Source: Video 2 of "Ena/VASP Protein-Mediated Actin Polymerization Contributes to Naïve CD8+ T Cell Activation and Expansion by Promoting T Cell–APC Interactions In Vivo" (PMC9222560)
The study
The authors use mouse T cells lacking both EVL and VASP, the two Ena/VASP actin-regulating proteins expressed in blood cells, to ask what these proteins do when naive CD8+ T cells meet antigen-presenting cells.

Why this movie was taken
It is an example from the imaging of T cell priming. Dye-labelled OT-I T cells (specific for an ovalbumin peptide), either wild type (WT, cyan) or EVL/VASP double knockout (dKO, green), were co-transferred into WT mice with polyclonal WT control T cells (Poly, yellow). A day later, LPS-activated, ovalbumin-peptide-pulsed, tdTomato bone marrow-derived dendritic cells (BMDCs, red) were injected into the hind footpads. After 13 hours the draining popliteal lymph node was removed, kept warm and perfused, and filmed by two-photon microscopy. Single panel; coloured lines are the T cell tracks over the 33 min. Stacks were taken every 30-60 s; clock in min:sec; scale bar 50 µm. The bright area at upper left is not identified.

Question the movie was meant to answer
How does each T cell population move, and how does it interact with the BMDCs?

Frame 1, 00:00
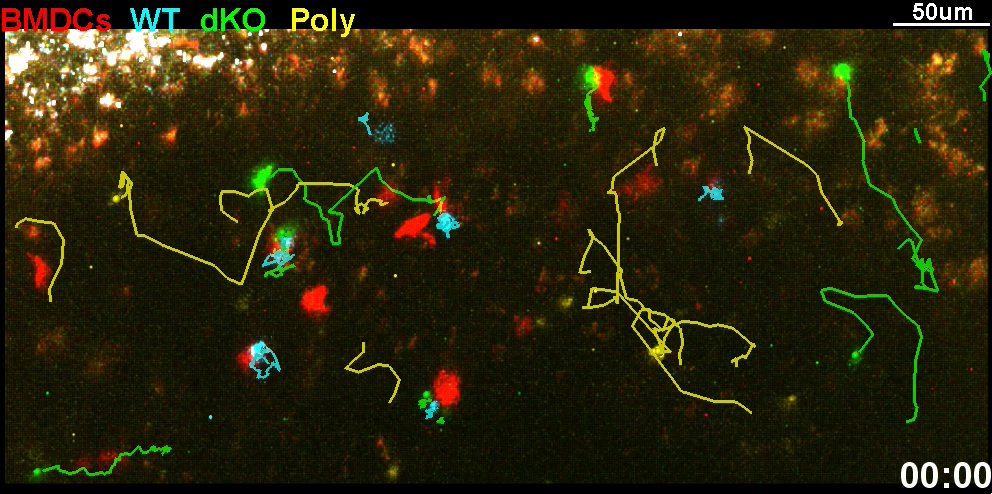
This is a draining lymph node during CD8+ T cell priming. Naive T cells normally crawl through the T cell zone along the stromal network, scanning dendritic cells. When the T cell receptor recognises its peptide, signalling and LFA-1 adhesion to ICAM-1 slow the cell and can hold it on the dendritic cell for hours. Both crawling and holding depend on remodelling cortical actin, and EVL and VASP promote actin filament elongation. The experiment asks whether OT-I cells lacking both can still migrate, stop and stay attached. The polyclonal cells, mostly blind to the ovalbumin peptide, share the tissue and report its baseline motility.

At 13 hours, in other priming studies often a period of stable contacts, several OT-I cells are already engaged: WT cells sit against BMDCs, dKO cells touch them too, and in two places both genotypes gather at the same BMDC. Loss of EVL and VASP therefore does not prevent encounter. Other dKO cells have no labelled BMDC beside them. The tracks, already drawn for the whole 33 minutes, show WT cells confined to tight knots, polyclonal cells mostly roaming, and dKO cells split between both behaviours. That split hints at weaker retention, but a still frame cannot show contacts breaking.

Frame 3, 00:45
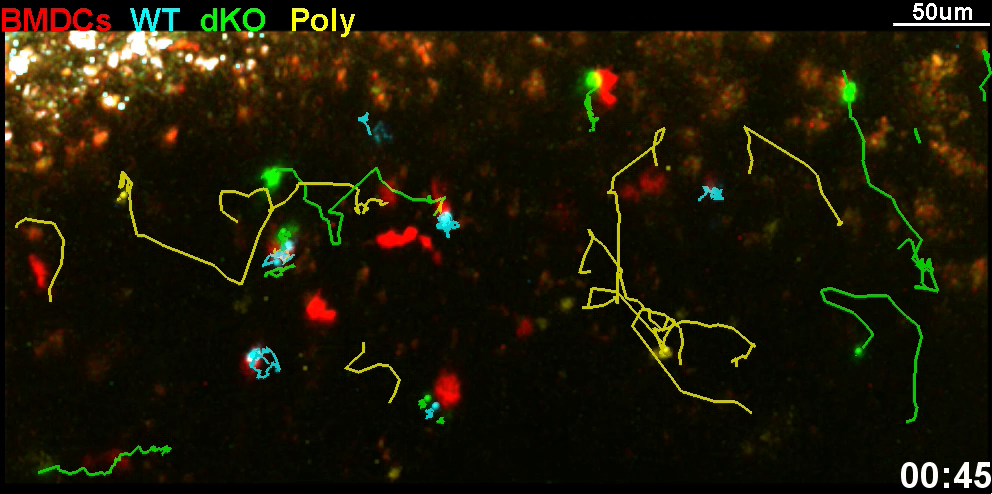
The two antigen-specific populations are already behaving differently. The WT cells seated on BMDCs stay put, consistent with T cell receptor signalling and integrin adhesion holding them there. One dKO cell with no labelled BMDC beside it elongates and travels about 11 µm along its track, roughly 15 µm/min, a speed typical of naive T cells crawling in lymph nodes. EVL and VASP are therefore not required for fast crawling here, probably because other actin regulators can drive the leading edge. A second dKO cell advances only about 5 µm and rounds up, perhaps pausing between steps. The dKO cell on the upper BMDC remains attached, so mutant cells can hold a contact at least this long.

The BMDCs are active partners: one shifts and stretches, with a drawn-out, beaded process behind it, and another extends a new lobe. Such movement could tug on attached T cells, but 45 seconds is too short to compare contact stability.

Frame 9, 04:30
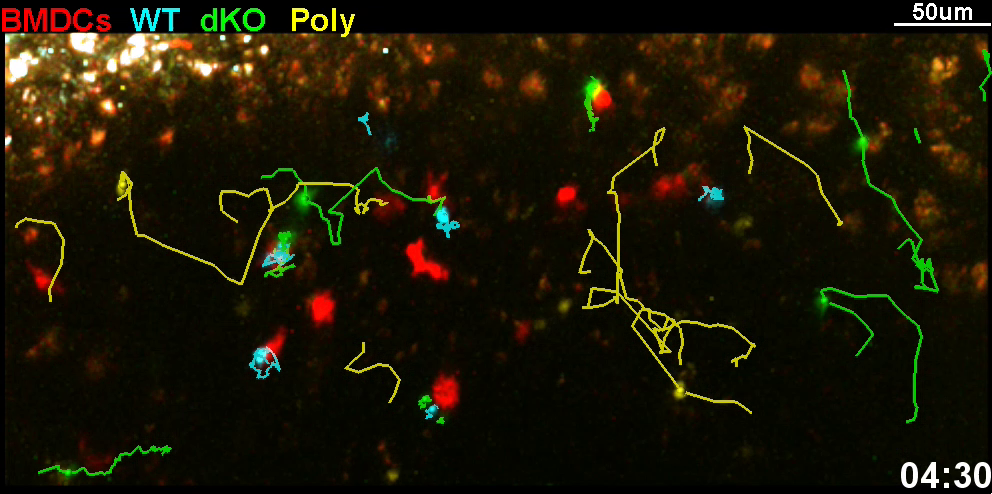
Retention on dendritic cells and free migration now run side by side. The WT cells on BMDCs barely move, although their partners change shape: one BMDC stretches away from its WT cell and another sends up a forked process, yet both contacts hold. This suggests adhesion strong enough to withstand dendritic cell movement. The dKO cell on the upper BMDC also stays attached as its partner extends a process and then rounds up, so loss of EVL and VASP does not prevent a contact lasting several minutes.

Three unattached dKO cells keep crawling, averaging roughly 6-11 µm/min, so the earlier 15 µm/min was probably a brief burst. One of them rounds a sharp bend, showing that mutant cells can still turn. A polyclonal cell that comes into view covers about 37 µm in three minutes, a comparable pace. The mutant deficit, if any, is therefore more likely in stopping or holding than in basic motility, but no dKO cell has clearly detached yet.

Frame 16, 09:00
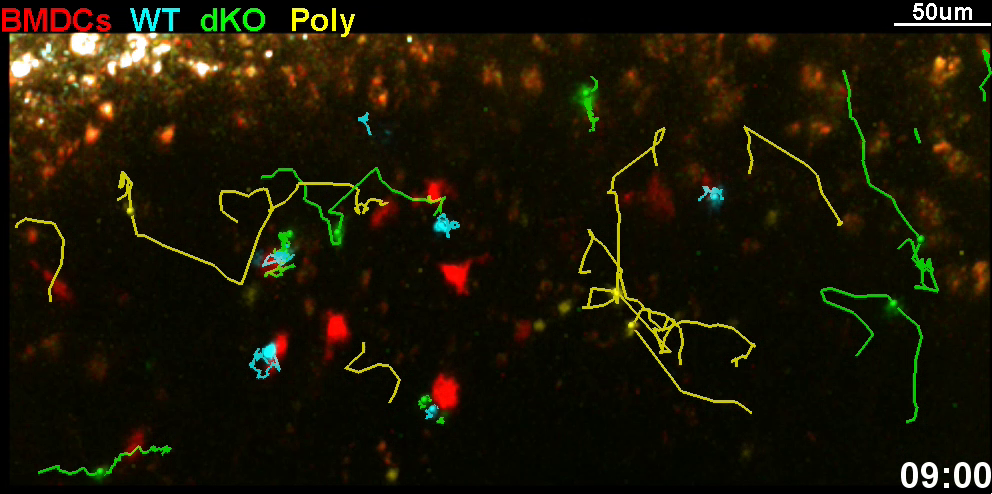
Some T cells are drawing apart from their visible dendritic cell partners, yet a loosened contact does not immediately set a cell crawling. On the upper BMDC the dKO contact stays visible until about 08:15. The BMDC then slides beneath the cell and fades to dim signal, probably sinking toward the edge of the imaged depth, while the dKO cell stretches and shifts only about 4 µm. Whether contact is lost or only moves deeper is unclear. A WT cell parts from its partner too: from about 06:45 a gap of a few micrometres separates it from the forked BMDC, yet it rounds up and stays parked. Lingering calcium signals or a dendrite too thin to see may still hold it. Farther right, another parked WT cell keeps a patch of BMDC signal against it while a larger BMDC moves off. Separation is therefore not specific to the mutants.

Free dKO cells remain motile: one covers about 58 µm (13 µm/min), another pauses and then surges, and a third makes a U-turn. A slower dKO cell creeps behind a moving BMDC, either loosely tethered or coincidentally heading the same way. The cluster holding both genotypes on one BMDC persists, so some dKO contacts are durable.

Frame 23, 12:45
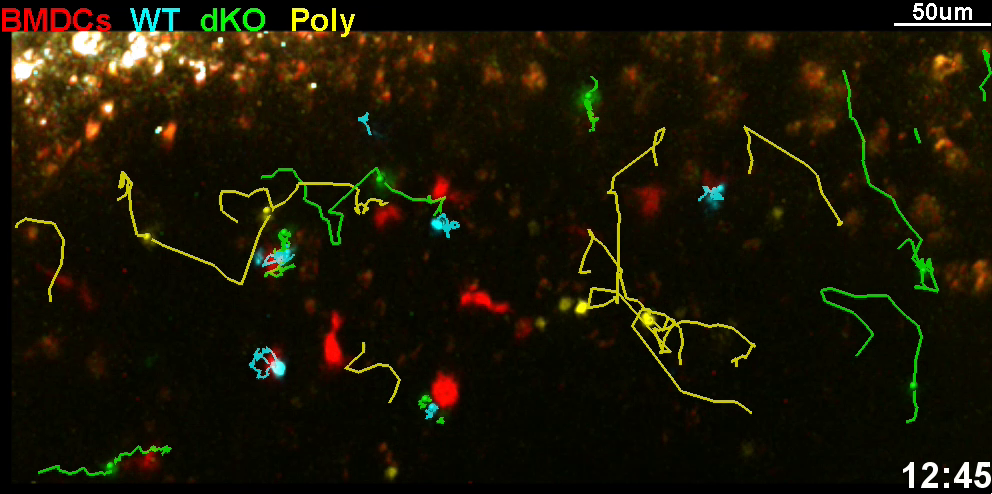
The WT cell on the lower-left BMDC shows that staying attached does not mean standing still. It shifts about 10 µm from one side of its partner, across its face, to the other, yet never separates. It is probably sliding over the membrane, renewing adhesions as it goes, although movement of the BMDC itself may contribute. Both mixed-genotype clusters also persist, so the dKO cells there are still holding.

Free dKO cells alternate runs with slow phases. One bursts at about 20 µm/min, then slows and turns toward two BMDCs; another averages about 12 µm/min. A third, after a long straight run, advances only about 15 µm in nearly four minutes with no labelled BMDC beside it. It may be scanning an unlabelled cell, but polyclonal cells also slow to 2-5 µm/min, so slowing alone does not indicate antigen recognition.

The central BMDC without attached labelled T cells bends, stretches and crawls roughly 19 µm, bringing its surface to new scanning sites. No clear dKO detachment occurs.

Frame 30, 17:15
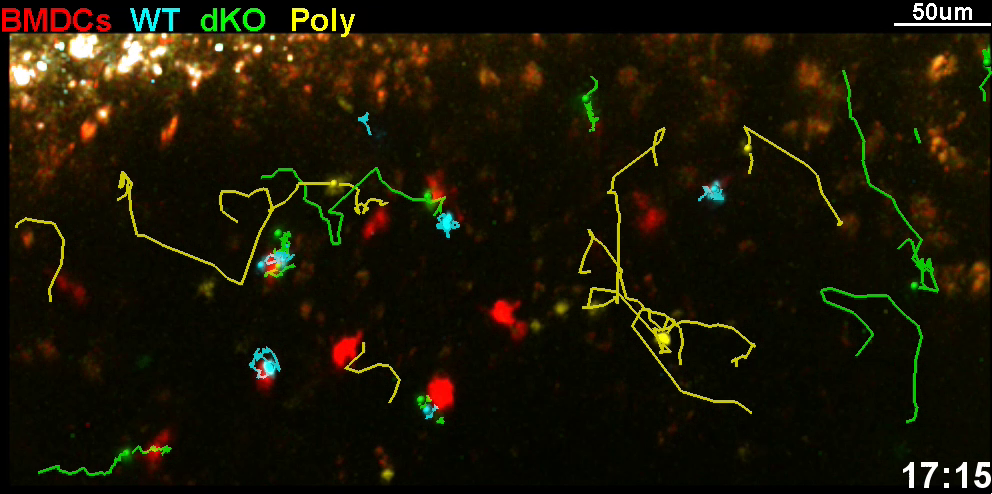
A free dKO cell now appears to be captured by a dendritic cell. The cell that had turned toward two BMDCs crawls on at about 9 µm/min, reaches the BMDC above a parked WT cell by about 15:45, then slows to 3-6 µm/min against it. Slowing on arrival fits a T cell receptor stop signal, implying that cells lacking EVL and VASP can still find an antigen-bearing partner and begin to arrest. Overlap in depth or a chance pause remains possible, and duration is the real test.

The WT contacts are being renewed as well as kept. The parked WT cell had sat a few micrometres below that same BMDC, which now sends a process down to it by about 17:15, so a parted pair can touch again. The WT cell on the lower-left BMDC slides back over its partner without separating, and both mixed clusters hold. Another dKO cell again trails its moving BMDC at roughly 2-3 µm/min, though a physical tether is unproven. The dKO cell that made the long straight run now zigzags within about 15 µm, with no labelled BMDC beside it.

Two central BMDCs without attached labelled T cells retract their processes and become compact, probably through actomyosin contraction. A polyclonal cell covers about 40 µm, pausing midway.

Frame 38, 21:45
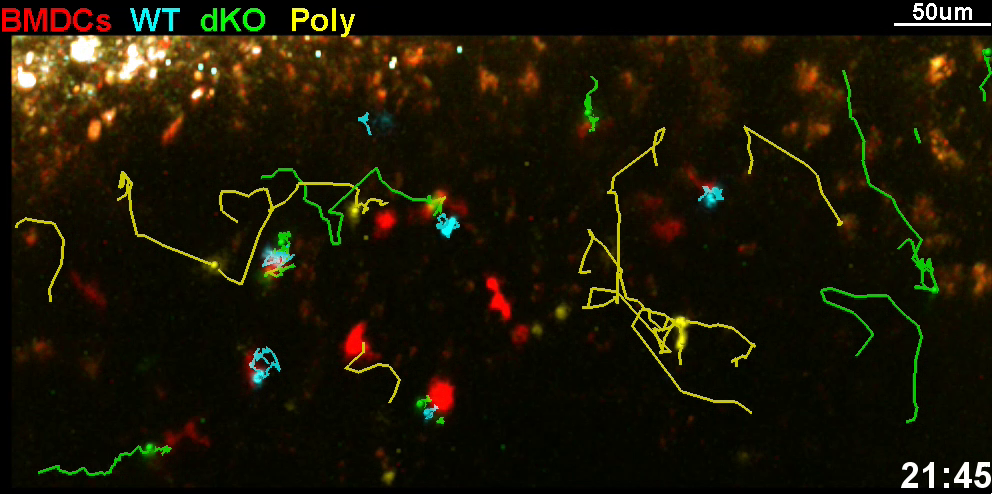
The apparent dKO capture is holding. The cell that reached the BMDC above a parked WT cell stays against it, drifting only a few micrometres while its partner changes shape. That makes about six minutes of contact, which strengthens the case for a real stop signal over a chance pause.

The dKO cell first seen on the upper BMDC is also with a partner. Dim BMDC signal beneath it brightens from about 18:45 and lies against it at 21:45, most simply the same BMDC rising back into the imaged depth, although a different one could have arrived. This dKO cell has crept in the same direction as the BMDC signal, so it may be moving with its partner.

The trailing dKO cell follows its BMDC about 12 µm, at roughly 3 µm/min, and the two now touch: the BMDC body moves ahead and draws out a process whose near end stays against the T cell. That makes a physical link more plausible than a shared path. In the upper-left mixed cluster a dKO cell stretches out past the BMDC edge without leaving, and both clusters persist. One polyclonal cell slows beside a BMDC, a few micrometres off and without clearly docking.

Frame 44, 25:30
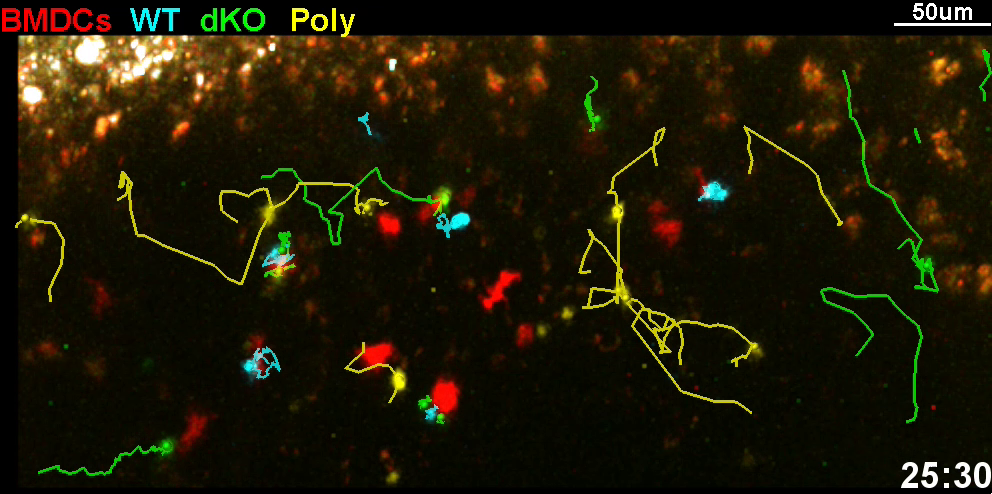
The trailing dKO cell now loses visible contact with its BMDC. The process that linked them still reaches the T cell at 23:15, then draws back toward the BMDC body, leaving a gap of a few micrometres at 24:00. The T cell creeps only about 8 µm over the whole interval, so the parting comes mainly from the BMDC moving off. Weak adhesion is one explanation; a pull too strong for any T cell, or a thin link below detection, are others.

Other dKO contacts last. The cell at the BMDC above the parked WT cell has stayed for nearly ten minutes, although BMDC signal beside it looks thin and dim, and BMDC signal still abuts the dKO cell on the upper BMDC. Both mixed clusters persist, and the lower-left WT cell again shifts along its partner without separating.

Polyclonal cells show mixed motility. One turns sharply and covers about 55 µm (15 µm/min), passing close to the upper-left mixed cluster without stopping, and two that start close together separate at roughly 8-10 µm/min. The tissue therefore supports fast crawling. Yet another polyclonal cell has hovered near a BMDC for several minutes at about 1-3 µm/min, so low speed alone does not prove peptide recognition.

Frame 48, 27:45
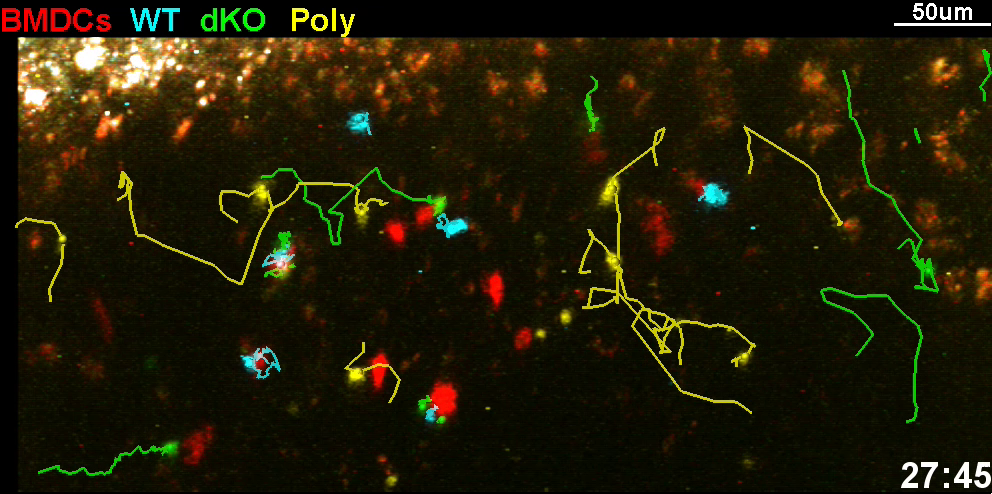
A polyclonal T cell now shows what dendritic cell scanning without arrest looks like. It reaches a BMDC by about 26:15, overlaps its body at 27:00 and is on the far side by 27:45, covering roughly 25 µm at about 10 µm/min. If the two truly touched rather than passing at different depths, the polyclonal cell probably found no peptide it recognised and so received no stop signal. With CD4 T cells and footpad-injected BMDCs, polyclonal contacts were likewise frequent but short, mostly under 5 min (PMC6682365).

The captured dKO cell behaves differently: after about 12 minutes it remains against BMDC signal above the parked WT cell, which becomes brighter and more compact beside it, making loss of the partner unlikely. Both mixed clusters persist. On the upper BMDC the dKO cell keeps contact, but the BMDC body slides farther along while the T cell holds its place, so they touch over less of their surfaces.

A WT cell near the upper-left tissue brightens, probably entering the imaged depth, and moves only about 5 µm with no labelled BMDC beside it. Slow OT-I cells without visible partners are therefore not exclusively dKO. The trailing dKO cell barely advances and stays apart from its BMDC, although the gap narrows late as the BMDC shifts back.

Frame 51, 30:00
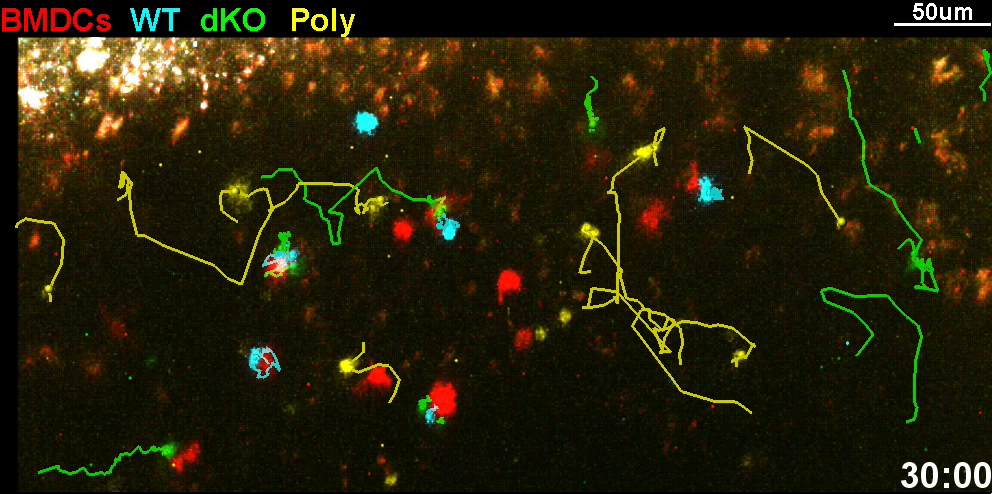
Dendritic cell movement is now testing the contacts, with different outcomes. On the upper BMDC the pair parts: from about 28:30 the BMDC moves off and a gap of about 5 µm opens by 29:15, while the dKO cell stays almost where it was. The BMDC remains in view, so fading out of the imaged depth cannot explain this, although a thin process could still join them. A polyclonal cell crawls past this BMDC without pausing.

The captured dKO cell instead stays with a changing partner. The BMDC beside it loses its compact form, and BMDC signal spreads to that cell's other side, either an extended process or a second BMDC arriving. That makes about 14 minutes of contact. Both mixed clusters persist; in the upper-left one a dKO cell now lies on the opposite side of the BMDC's lower face, about 14 µm from where it was at 20:15, so a mutant cell can probably slide over a partner without leaving it.

The trailing dKO cell hardly moves, yet its BMDC contracts, swings back and touches it again by 29:15. Re-contact fits either a thin link or a BMDC that turned back on its own. Polyclonal cells keep their stop-and-go motility: the passing cell covers about 26 µm, another about 19 µm before stalling near a turn.

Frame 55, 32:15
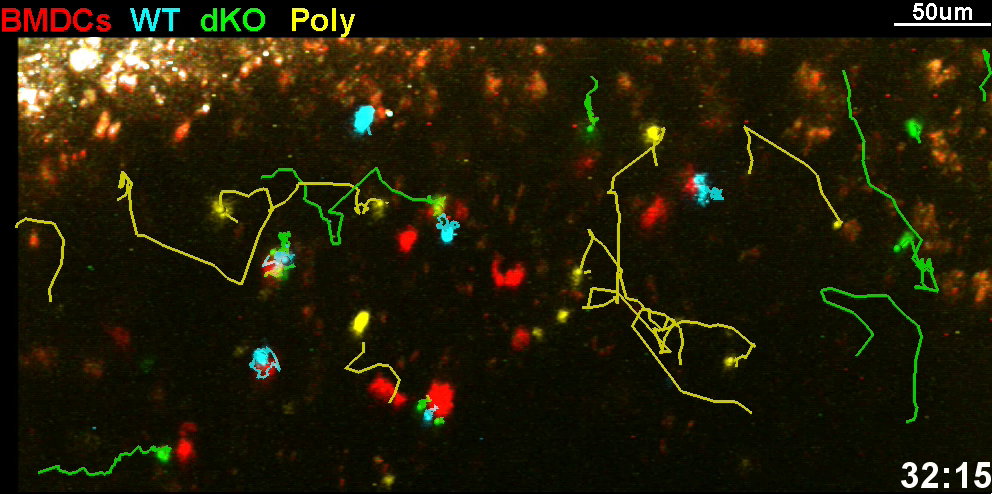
Some polyclonal T cell pauses prove temporary. The cell that slowed after crossing a BMDC elongates and crawls away, covering about 24 µm at 10 µm/min. Another that had stalled near its turning point hesitates, then accelerates to well over 10 µm/min. This fits repolarisation without a lasting T cell receptor stop signal. The polyclonal cell hovering near a BMDC has still not left, though a gap separates the two.

Several antigen-specific contacts outlast these pauses. The captured dKO cell has stayed about 16 minutes, both mixed clusters persist, and the lower-left WT cell remains on its partner. Others stay loose. The upper BMDC remains a few micrometres from its former dKO partner, which does not crawl off. The trailing dKO cell abuts its BMDC until about 31:30, then a small gap reopens as the BMDC extends a new lobe. A dKO cell near the right edge resumes slow crawling, about 4 µm/min, with no labelled BMDC beside it.

The central BMDC reshapes from compact to horned without holding a labelled T cell. This field therefore shows both durable and loosened dKO contacts; whether loosening is commoner than in WT needs population measurements.

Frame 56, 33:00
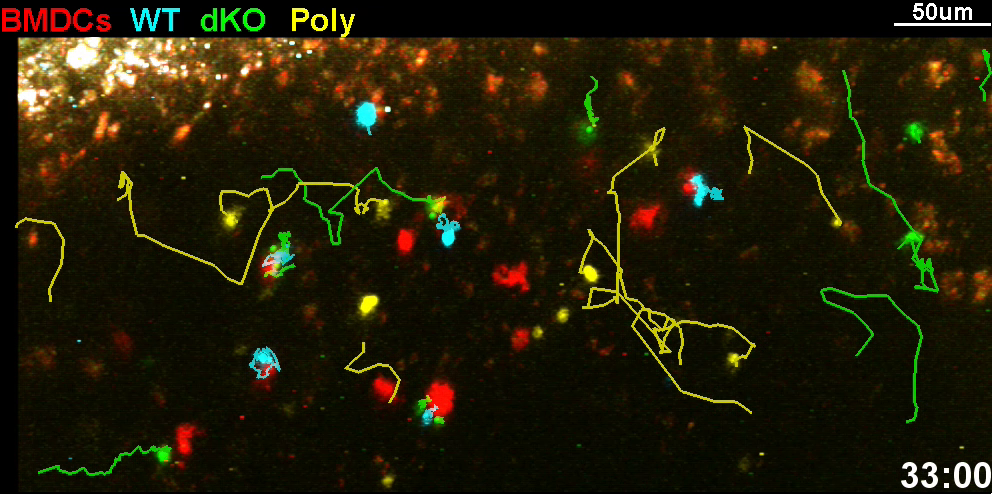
The lymph node ends the movie with many antigen-specific T cells still held and most polyclonal cells still searching. One polyclonal cell advances about 10 µm in 45 seconds, roughly 14 µm/min, while others take steps of about 6-9 µm, so the tissue remains permissive for migration. The captured dKO cell has now stayed about 17 minutes against its dim, spreading BMDC. Both mixed clusters and the lower-left WT contact also persist.

The central BMDC changes from horned to several-lobed with little net movement, probably through actin-driven protrusion that samples its surroundings. The BMDC ahead of the trailing dKO cell extends away while that cell stays put, and the upper BMDC is still separate from its former dKO partner.

Across the movie, WT cells stayed confined, whereas dKO cells were either confined or roaming. Two dKO cells visibly parted from BMDCs that moved on (24:00, 28:30-29:15), one of them only temporarily, but a WT cell was also apart from its BMDC for several minutes without roaming. Without EVL and VASP, cells can crawl, arrest and hold. The roaming and parted dKO cells fit less frequent or weaker engagement, but one field cannot establish that.

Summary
In this draining lymph node, T cells alternate between searching and antigen-driven arrest. Crawling, typically 12-15 µm/min for T cells in resting nodes (PMC6743022), brings them to dendritic cells; peptide recognition is then expected to stop them through T cell receptor signalling, with LFA-1 adhesion stabilising the longest contacts. At 00:00 several WT and dKO OT-I cells already sit at BMDCs. WT cells stay confined for as long as they are tracked, even sliding across a partner (12:45, 17:15) or sitting apart from it for several minutes (from 06:45). The dKO cells split: some hold, including those in two mixed-genotype clusters that persist to 33:00, while others roam at about 6-13 µm/min with faster bursts. One roaming dKO cell reaches a BMDC by about 15:45 and remains until the end, about 17 minutes. Two other dKO cells part visibly from BMDCs that move on, one at 24:00, touching again by 29:15, and one at 28:30-29:15. Polyclonal cells mostly crawl and pause, and one crosses a BMDC without stopping (26:15-27:45). EVL and VASP are thus dispensable here for crawling, arresting and holding, though not shown to be dispensable for holding as well as WT cells do.

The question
Partly answered. Most polyclonal cells roam with temporary pauses (25:30, 27:45, 32:15), but one hovers beside a BMDC from about 19:00 to the end without clearly docking, so slowness is not a safe sign of antigen recognition. WT OT-I cells remain confined, mostly beside BMDCs, though one has no labelled partner (27:45). The dKO OT-I cells show durable contacts (mixed clusters; capture at 15:45), partings (24:00, 29:15), and long-range migration without a labelled BMDC (00:00-12:45). One long-range dKO cell then zigzags within about 27 µm until the end, still with no labelled BMDC. A second field from the same study shows a similar split, with WT tracks compact and dKO tracks either compact or long. This fits less frequent or less stable engagement without EVL and VASP. However, few cells were tracked, partners can leave the imaged depth (09:00), and a WT cell also parted for a time, so weaker retention is suggested, not demonstrated.

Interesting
First, both dKO partings happen as the BMDC moves off and the T cell lags, whereas the lower-left WT cell keeps contact while its BMDC swings around it. Cells lacking EVL and VASP may resist pulling less well. Confidence is low, with three pairs and one WT cell that also parted. Test by comparing how often moving BMDCs lose WT and dKO partners, with membrane labels to reveal thin tethers.

Second, BMDC mobility varies with T cell load: the two holding mixed clusters shift less than about 10 µm, the two accompanied by single dKO cells roughly 40 µm, and two central ones without labelled T cells about 55-57 µm net. Clustered T cells may anchor dendritic cells, or settled ones may collect T cells. Confidence is low. Test by tracking BMDCs with and without peptide, before and after contact.

Third, cells of both genotypes slide over a BMDC without leaving it: the lower-left WT cell repeatedly, and a dKO cell in the upper-left cluster (20:15-28:30). They may form mobile kinapses; in vitro, naive CD8 T cells stay for hours on stimulatory spots in this mode (PMC5775504). Confidence is moderate that they shift, low about the mechanism. Test by imaging calcium and LFA-1 in both genotypes at higher resolution.

